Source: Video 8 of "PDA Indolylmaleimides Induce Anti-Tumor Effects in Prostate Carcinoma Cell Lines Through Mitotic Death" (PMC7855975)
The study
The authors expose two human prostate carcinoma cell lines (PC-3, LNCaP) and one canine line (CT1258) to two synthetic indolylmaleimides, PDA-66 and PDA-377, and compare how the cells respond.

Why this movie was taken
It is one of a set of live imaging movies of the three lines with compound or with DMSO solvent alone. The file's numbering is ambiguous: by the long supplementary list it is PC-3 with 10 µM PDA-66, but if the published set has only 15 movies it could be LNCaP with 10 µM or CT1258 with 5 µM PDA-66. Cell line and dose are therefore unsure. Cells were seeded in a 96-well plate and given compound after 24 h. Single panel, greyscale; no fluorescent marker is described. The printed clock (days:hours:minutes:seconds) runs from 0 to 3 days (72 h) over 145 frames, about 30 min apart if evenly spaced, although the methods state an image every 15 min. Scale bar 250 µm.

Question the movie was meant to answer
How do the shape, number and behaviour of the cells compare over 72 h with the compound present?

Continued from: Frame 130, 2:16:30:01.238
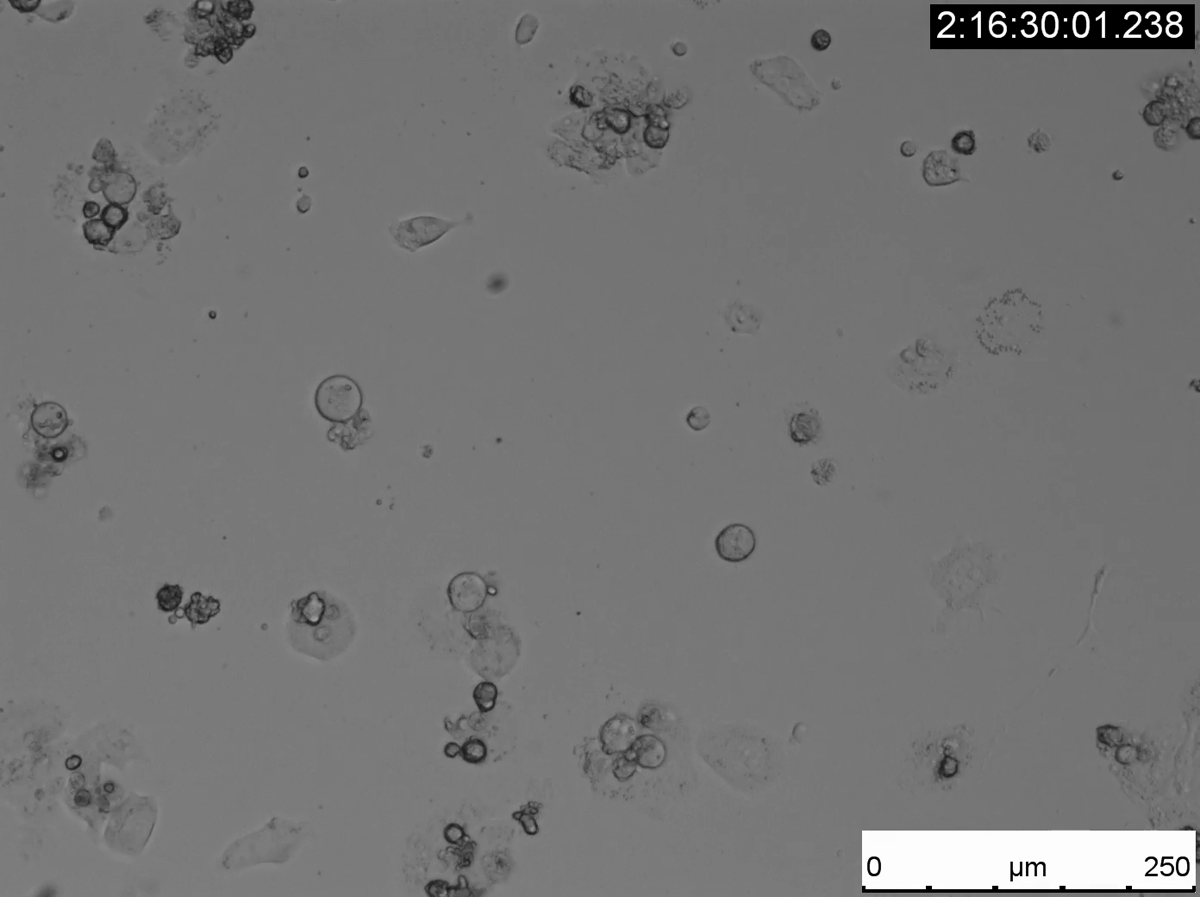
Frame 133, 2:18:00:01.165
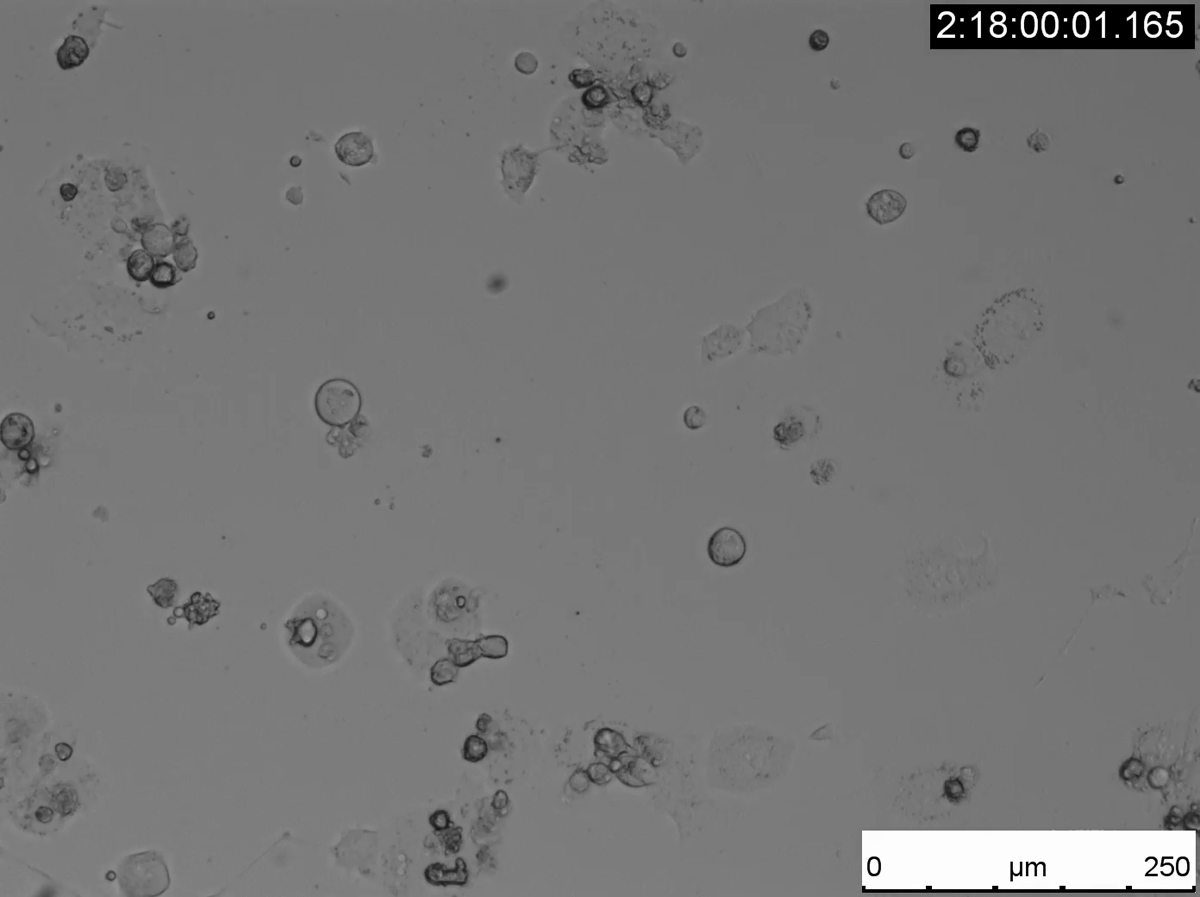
Crawling does not depend on holding a tailed shape: the two tailed cells lose their polarity but keep moving. The upper-centre wedge is an oval by 65 h and the upper-right one a sphere by 65.5 h; they shift about 80 and 50 µm by 66 h. Repeated contraction and weak adhesion, with brief protrusions between frames, could explain this, perhaps helped by contact with neighbours. A flat cell from the upper right apparently travels over 150 µm and stops against a smaller granular body, so fast migration survives.

The large central sphere, round since 56.5 h, sinks into a broad crumpled outline at 65 h, about eight hours later and without visible daughters. In the same half hour the flat cell just below it is replaced by a mass of blebs, so one cell re-spreads while its neighbour collapses.

At the upper-centre cluster, a granular cell crawls out and stays tethered by a thin thread. A dark, corpse-like body at lower left turns paler and angular by 66 h; membrane failure or re-attachment both fit. The sphere right of centre stays round, now 4.5 h. Groups leave at the top and right edges, and no clear division appears.

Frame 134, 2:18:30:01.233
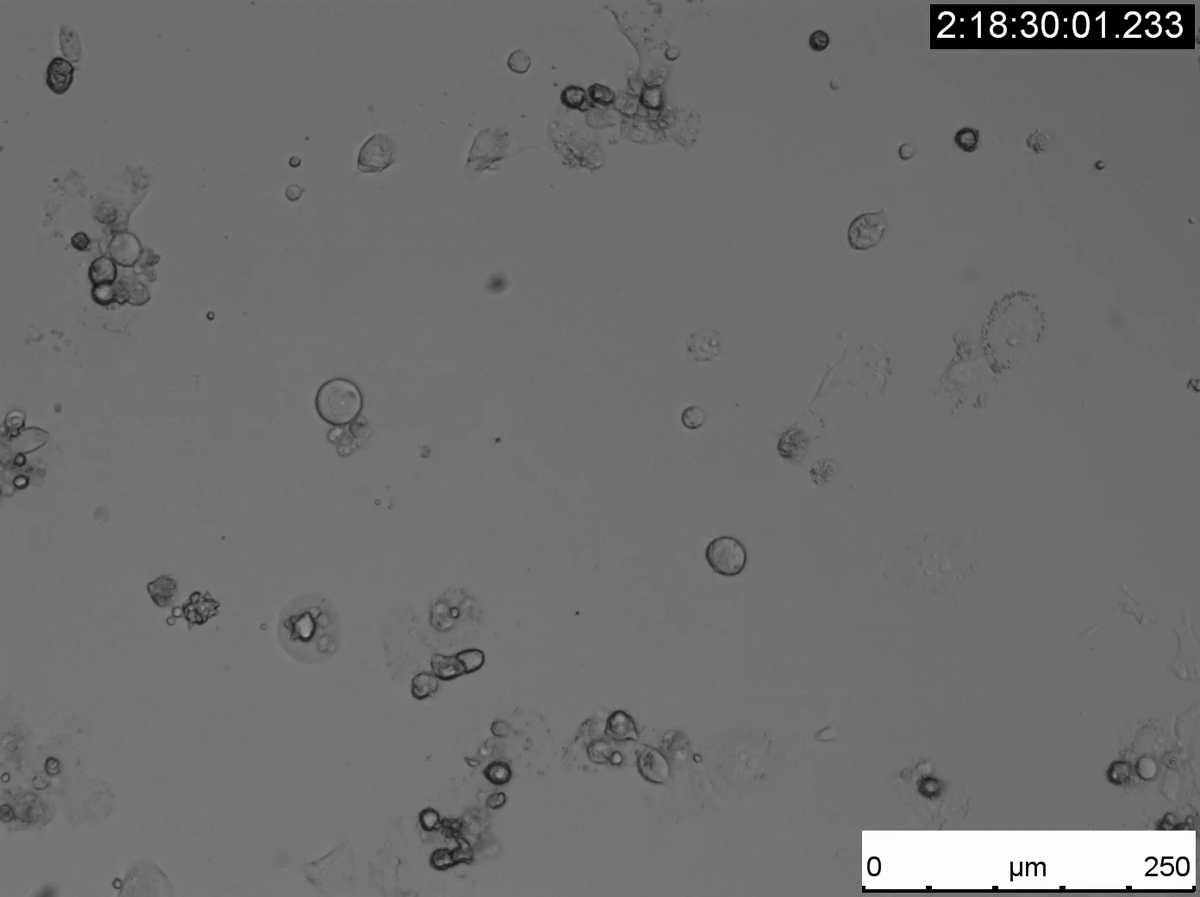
Surviving cells pull in broad, thin margins within half an hour while still moving, so contraction and adhesion turnover remain fast. In the upper-left group, a wide flat cell narrows to a stalk beside its attached spheres, which shift together by about 25 to 30 µm. This suits a contracting cell dragging attached bodies, and the still-smooth spheres show that moving them need not burst them.

Right of centre, the two touching granular cells part. The larger appears to become a thin sheet with a long process toward a dark remnant, probably a trailing adhesion or retraction fibre, though active extension could look similar. At the top cluster, the tethered cell moves farther out without breaking its thread. Two nearly round cells develop pointed corners and shift about 20 to 25 µm, again showing brief polarity.

At the left edge, a granular sphere is replaced by a smooth, clear, almond-shaped body; deformation, blister formation or a neighbour moving in all fit. The isolated sphere remains undivided after five hours, and no clear division appears.

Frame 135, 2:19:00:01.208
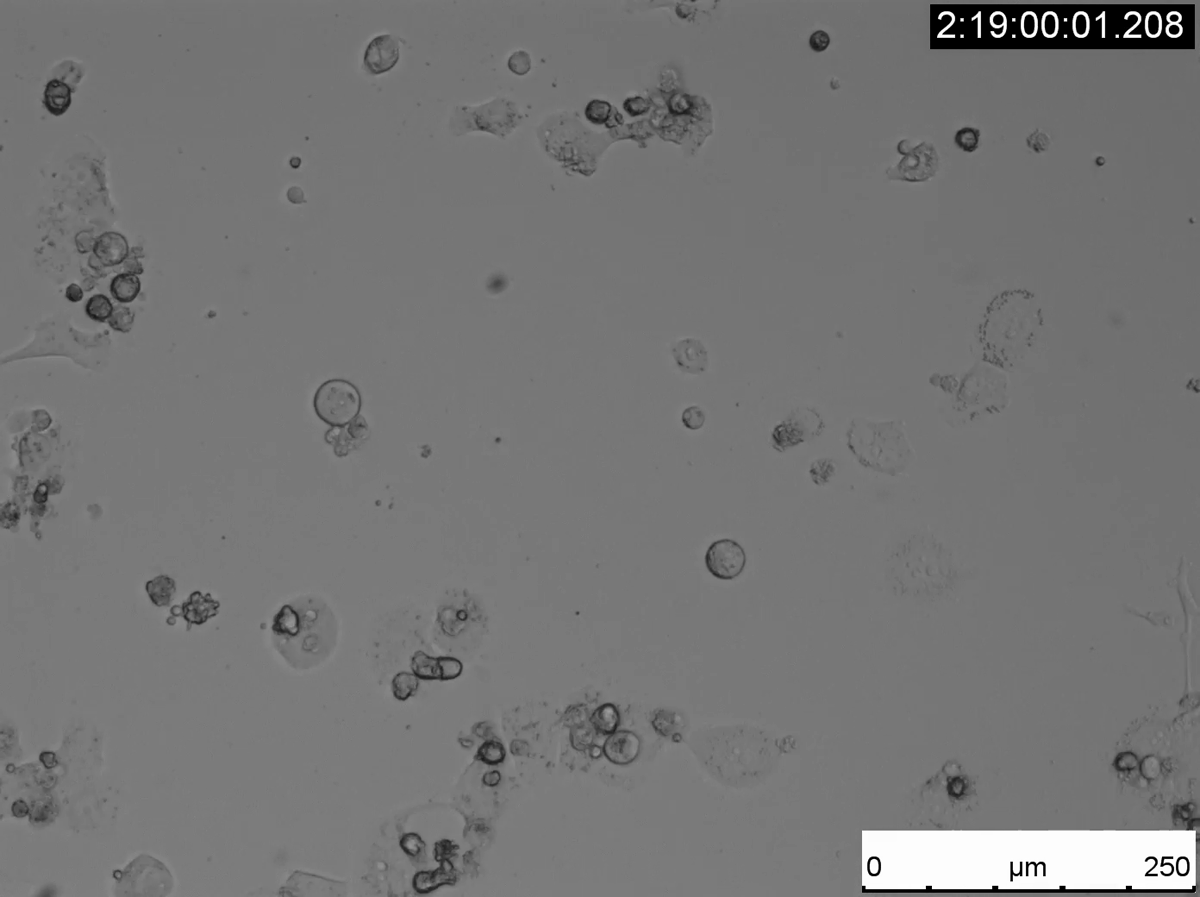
Surviving cells are releasing thin processes and relocating, so adhesion turnover and contraction still drive fast migration. Right of centre, the thin sheet apparently loses its long process and becomes a broad polygon about 60 µm lower. It moves toward the side the process pointed to, which weakens my trailing-adhesion reading; the process may have been exploratory. In the upper centre, the cornered cell apparently travels about 75 µm, while the tethered one drops its thread and spreads.

The lower-left flat cell shifts its corpse to its margin while paler inclusions remain inside its outline. The corpse therefore probably rides on the surface, although movement inside a large phagosome could look similar.

Contraction also reverses: the narrowed upper-left cell widens again around its spheres. At the left edge the clear almond-shaped body gives way to granular, crumpled material, through blister collapse, re-spreading or displacement. The isolated sphere persists, and no clear division appears.

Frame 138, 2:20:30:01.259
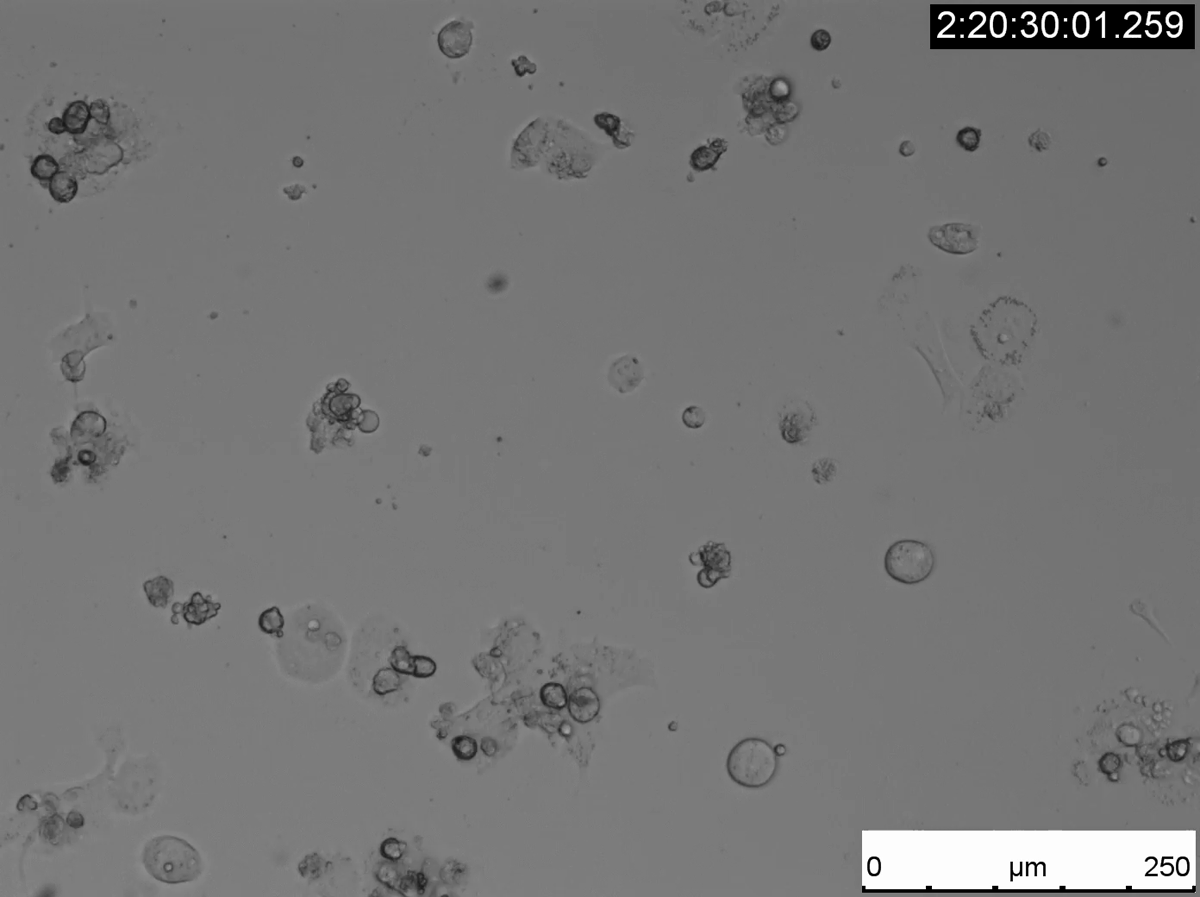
Two long-lived spheres collapse while two flat cells round up, so rounding and blebbing death proceed together in neighbouring cells. The large left-centre sphere, formed when a whole flat cell rounded at 56 h, is smooth to 67.5 h and a dense mass of blebs by 68 h. It therefore spent about 11.5 h undivided before a collapse that took half an hour, as a cell dying in mitotic arrest would. The isolated sphere, round since about 61.5 h, deforms at 68 h and is shrunken and blebbed by 68.5 h, also consistent with apoptosis after prolonged rounding, though its nucleus is unseen.

Two broad, faint cells nearby stay flat to 68 h, yet both are smooth spheres by 68.5 h, roughly 32 and 36 µm across, one still carrying its corpse. Such size suits polyploidy or swelling.

Migration persists: the right-hand polygonal cell apparently crawls to the granular pair, with a tail pointing back along its path at 68 h. Two upper granular cells come to share one outline, through overlap or possibly fusion. No clear division appears.

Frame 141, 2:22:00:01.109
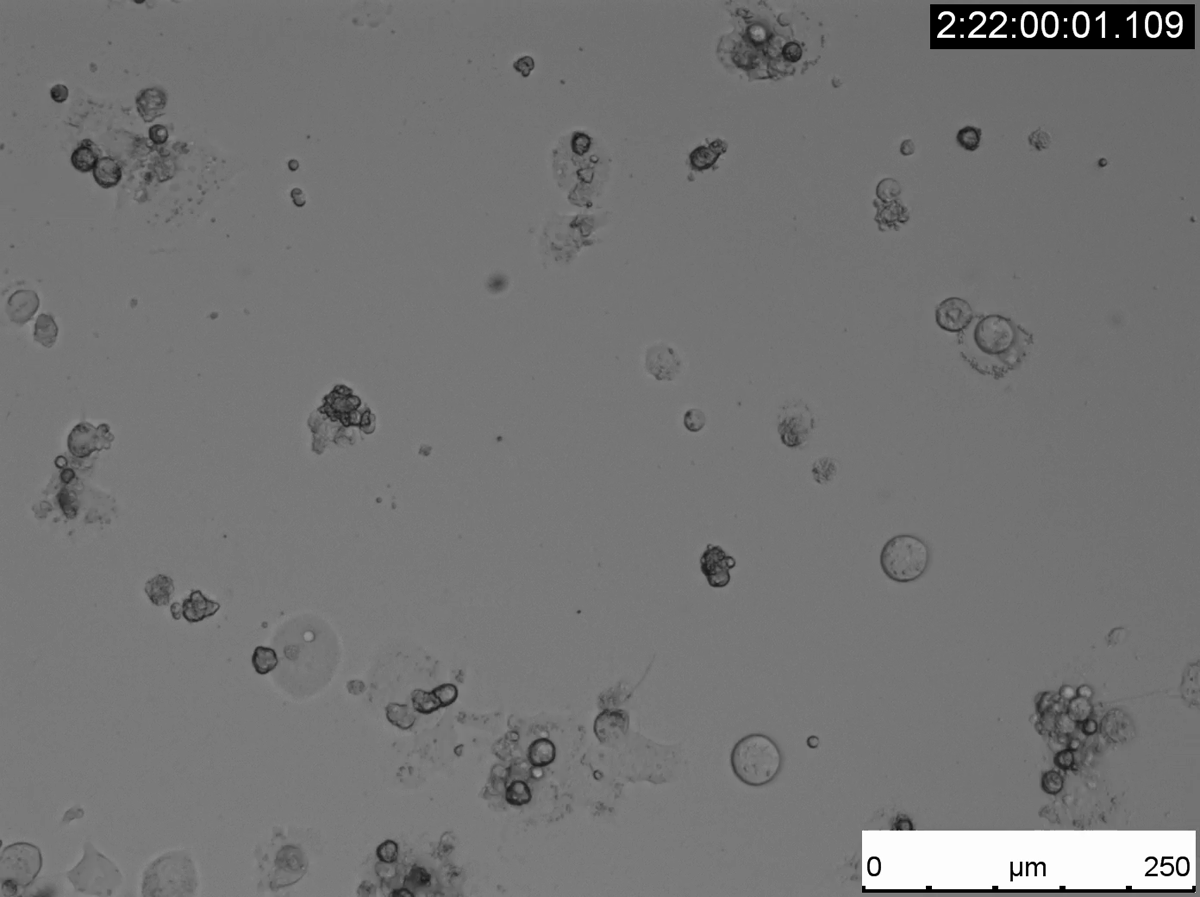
Cell pairs are separating and re-stacking, while the flat-to-blebbing switch still takes about half an hour. The two upper granular cells that shared one outline contract into touching bodies at 69 h and lie apart as flat cells by 70 h, so overlap now looks more likely than fusion.

On the right, the lower granular cell rounds by 69 h and by 70 h sits within its flat neighbour's outline. A sphere inside a flat cell can therefore be a second, rounded cell lying on it, not only a bleb or vacuole. Just above, an elongated cell is thin and spread at 69.5 h and a blebbed mass by 70 h, probably apoptotic.

The two giant spheres stay smooth; one sheds its corpse by 69 h. The central lower cluster splits, its right-hand cell drawing out a thin process, probably a retraction fibre. The left-centre blebbed cell loses its last smooth bubble, consistent with advancing death. No clear division appears.

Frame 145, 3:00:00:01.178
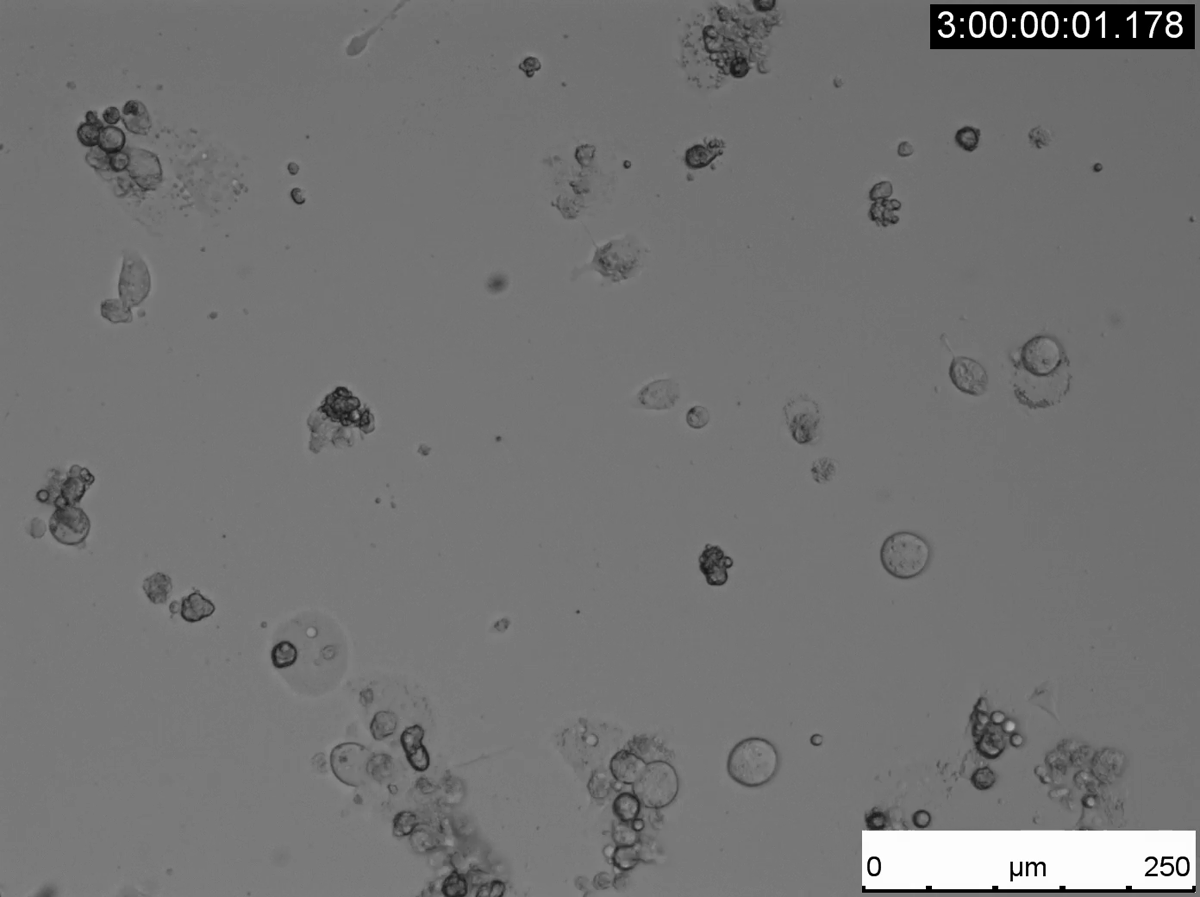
The cells end the movie still motile and contractile, but with no sign of having grown as a population. In the lower centre, a flat cell extends a thin process that ends in a small body by 70.5 h. That body lies free as a 35 µm rod at 71 h and is compact by 71.5 h. This fits a process breaking off and contracting, and supports my guess that some small bodies are cell fragments.

Two large pale spheres then appear between 71.5 and 72 h. One replaces a spread cell, suggesting abrupt rounding; the other sits against a granular sphere and could be a giant bleb. On the right, a sphere beside a flat cell re-spreads by 70.5 h and crawls off with a tail, without visible daughters. The two giant spheres stay intact for at least 3.5 h.

At 72 h a sparse mix of spheres, crawling cells and blebbed remnants remains. Proliferation has failed or been offset by death and movement out of view; without a solvent control, the drug's role stays unproven.

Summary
These prostate carcinoma cells use integrin adhesion and actin protrusion to spread and crawl, and they must round up on a spindle to divide. At 0 h most were attached, many of them spindle-shaped or in small islands. By 9 h roughly half were smooth spheres, and by 18 h long polarised shapes were rare. Individual spheres then lasted far longer than a normal division: round phases of about 7 h (7 to 14.5 h), 10 h (38 to 48.5 h), 12 h (40.5 to 53 h) and 8 h (45.5 to 53.5 h) ended in flattening without clear daughters. Others ended in collapse, after about 8.5 h (17.5 to 26.5 h) or 11.5 h (56 to 68 h). Some flat cells blebbed and condensed within an hour. Blebbing was not always fatal: two spheres blebbed at 24.5 h and were flat cells at 25.5 h. Survivors kept crawling, sometimes with brief tails (64.5 h). By 72 h, spheres up to about 36 µm, flat cells and blebbed remnants were left. Arrested mitosis ending in slippage or death is the best single reading, and the two fates are known to compete in arrested cells (PMC3006339). PDA-66 is reported to depolymerise tubulin in vitro (PMC5085236), which fits. One cell that re-rounded within two hours of flattening (59.5 to 61.5 h) shows that unstable adhesion and contraction contribute too.

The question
The movie answers this partly. Shape changes clearly, from spread or spindle-shaped cells (0 h) to spheres, broad flat cells and blebbed bodies (44.5, 57 and 72 h). Number shows no gain: separate objects fall slightly, from about 56 to 49, some of them corpses, and I identified no clear division, though movement across the edges, stacking and fragments prevent an exact count. Behaviour shifts to prolonged rounding, re-spreading and scattered death, with motility retained (66 and 72 h). Another movie of the set, from a culture of similar small cells that is probably this line's solvent control, starts about as sparse, shows round cells splitting within about an hour of a visible chromosome plate, and covers most of the field by 72 h. That makes failed proliferation here unlikely to be normal for these culture conditions, but this movie holds no control of its own, and its cell line and dose remain uncertain. Without DNA or death markers, mitotic arrest and apoptosis remain inferences.

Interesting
First, cells stay round for 7 to 12 h and re-spread undivided, and later spheres reach 32 to 36 µm, against about 20 µm on the first day. This could mean mitotic slippage and polyploidy; I am fairly sure of failed division, less of its cause, since swelling or fusion could also enlarge cells. Live histone and tubulin reporters, then DNA-content cytometry, would test it.

Second, small pale bodies seem to crawl or change shape, and one process appears to break off and contract (70.5 to 71.5 h). They may be motile fragments without nuclei, but my confidence is low because small whole cells could look the same. Nuclear and membrane labels with faster imaging would decide.

Third, flat cells carry blebbed remnants over long distances. The remnants often stay at the margin or drop off, so sticking seems likelier than engulfment, with moderate confidence. Confocal stacks, with a pH-sensitive dye on the corpses, would separate surface attachment from phagosomes.

